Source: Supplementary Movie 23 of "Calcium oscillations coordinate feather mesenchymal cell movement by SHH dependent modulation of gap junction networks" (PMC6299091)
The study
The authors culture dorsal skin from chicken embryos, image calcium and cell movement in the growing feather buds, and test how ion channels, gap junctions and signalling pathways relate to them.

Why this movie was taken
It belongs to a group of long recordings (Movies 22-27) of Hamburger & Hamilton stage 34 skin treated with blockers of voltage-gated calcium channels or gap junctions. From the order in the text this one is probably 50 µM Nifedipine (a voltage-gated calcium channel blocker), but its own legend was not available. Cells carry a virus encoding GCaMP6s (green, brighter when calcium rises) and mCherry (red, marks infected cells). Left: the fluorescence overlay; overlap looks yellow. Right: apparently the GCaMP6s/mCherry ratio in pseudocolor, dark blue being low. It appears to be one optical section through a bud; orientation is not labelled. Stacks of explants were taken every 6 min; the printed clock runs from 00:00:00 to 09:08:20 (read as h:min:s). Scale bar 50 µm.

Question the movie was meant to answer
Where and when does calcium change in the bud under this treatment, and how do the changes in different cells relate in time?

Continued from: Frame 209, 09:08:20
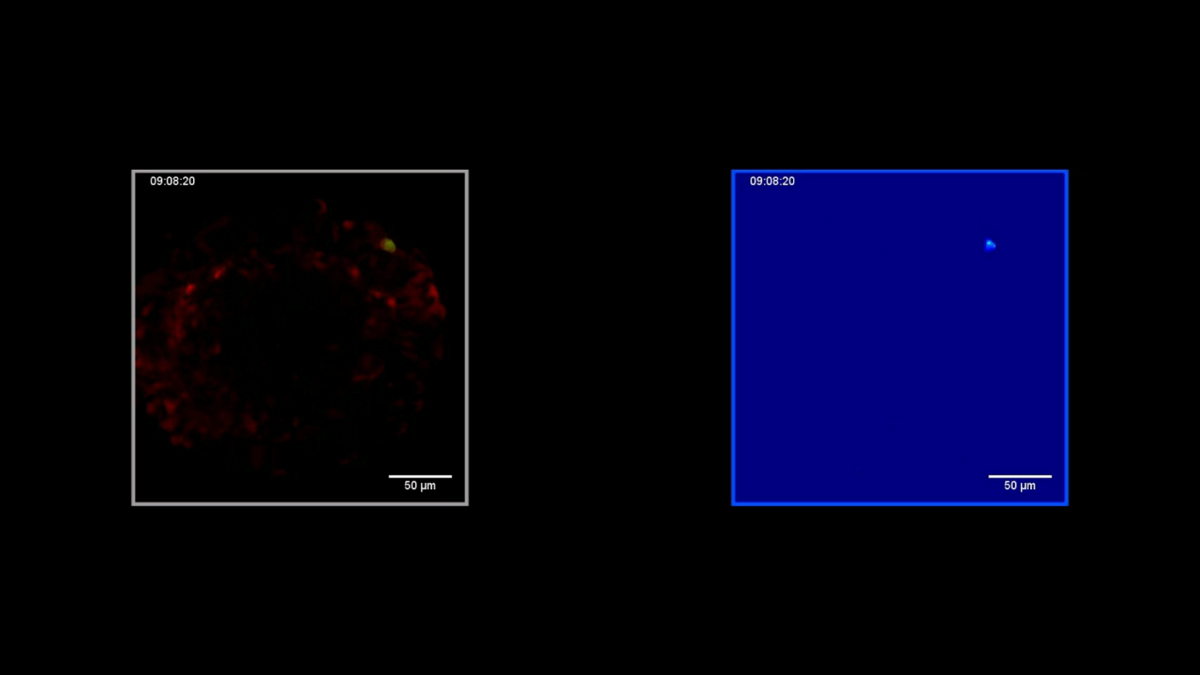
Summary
The feather bud's mesenchyme must move in a coordinated way as the bud elongates. The original study ties that movement to synchronized calcium oscillations, which need channels to admit calcium and connexin gap junctions to couple neighbours. Here, probably with L-type channels blocked by nifedipine, calcium rises were few, small and mostly solitary.

The bud was quiet at 0:00. A site at the lower margin then held GCaMP6s for about 50 min (0:47–1:35); later ratio episodes there (2:23–2:54, 3:34–4:22) had no GCaMP6s above background and are probably division of two weak signals. One marginal cell flared at 2:38. An interior point was active from 4:30 to 5:02, three separated sites overlapped at 6:45–7:01, two of them at places active before, and marginal sites followed from 7:33 to 8:12. At 9:08 one strongly mCherry-labelled marginal cell showed the strongest whole-cell rise.

The labelled section widened from about 190 to 240 µm and its centre darkened. A side view of what appears to be the same bud (Supplementary Movie 24) shows the dome rising by about 30 µm, so the section came to lie deeper in a growing bud. Growth thus continued without bud-wide calcium activity. Store release or entry through spared channels could explain the remaining rises, but neither was tested.

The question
The movie answers this partly. Calcium rose at isolated sites, first mainly at the lower margin, then in the interior (4:30–5:34 and 6:29–7:33), and finally around the margin (7:33–9:08). Durations ranged from a single sample to about 50 min. Most sites rose alone. The closest to shared timing were three sites at 6:45–7:01, but labelled cells between them stayed low and they began and ended at different times. No travelling wave or bud-wide synchrony was seen. In a companion recording with the same layout (Supplementary Movie 22), a central field rose together within an hour, fell by about 2:20 and rose again, covering over 12,000 µm² at its peak against roughly 100 µm² here. Such activity would therefore have been detected. Its treatment is not confirmed and buds may differ in stage: signals are sporadic before elongation and synchronized after it starts (PMC8214094), and dye coupling within the bud becomes efficient only by stage 35 (PMC11161087). The sparseness therefore cannot be assigned to channel block alone. Sampling about every 8 min, one optical plane and a darkening centre also hide events; the side view shows small groups of cells lighting outside this section.

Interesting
1. Two interior sites were active repeatedly: small mCherry-labelled points at 4:30–5:02 and again at 6:45–7:33, and a process toward the lower margin on and off from 5:02 to 9:00. Slow store release and refilling in particular cells could do this. I am fairly confident that the same places recur, less that they are the same cells, because the bud grows through the plane. Faster volumetric imaging, then blocking store-operated entry or store refilling, would test it.

2. The final marginal cell went from no obvious GCaMP6s to bright within one sample, after being compact for over four hours, and a second cell above the section lit at the same time in the side view. This could be chance, shared stress or a coupled pair. The rise is clear; the link is not. Longer imaging with a viability dye and a gap-junction blocker would help.

3. Several interior foci were only a few micrometres across, yet the central one lay beneath an elongated, brightly active cell in the side view. Some foci may be processes cut by the section rather than confined calcium. My confidence is moderate; a membrane marker with high-resolution z-stacks would show whether the whole cell responds.

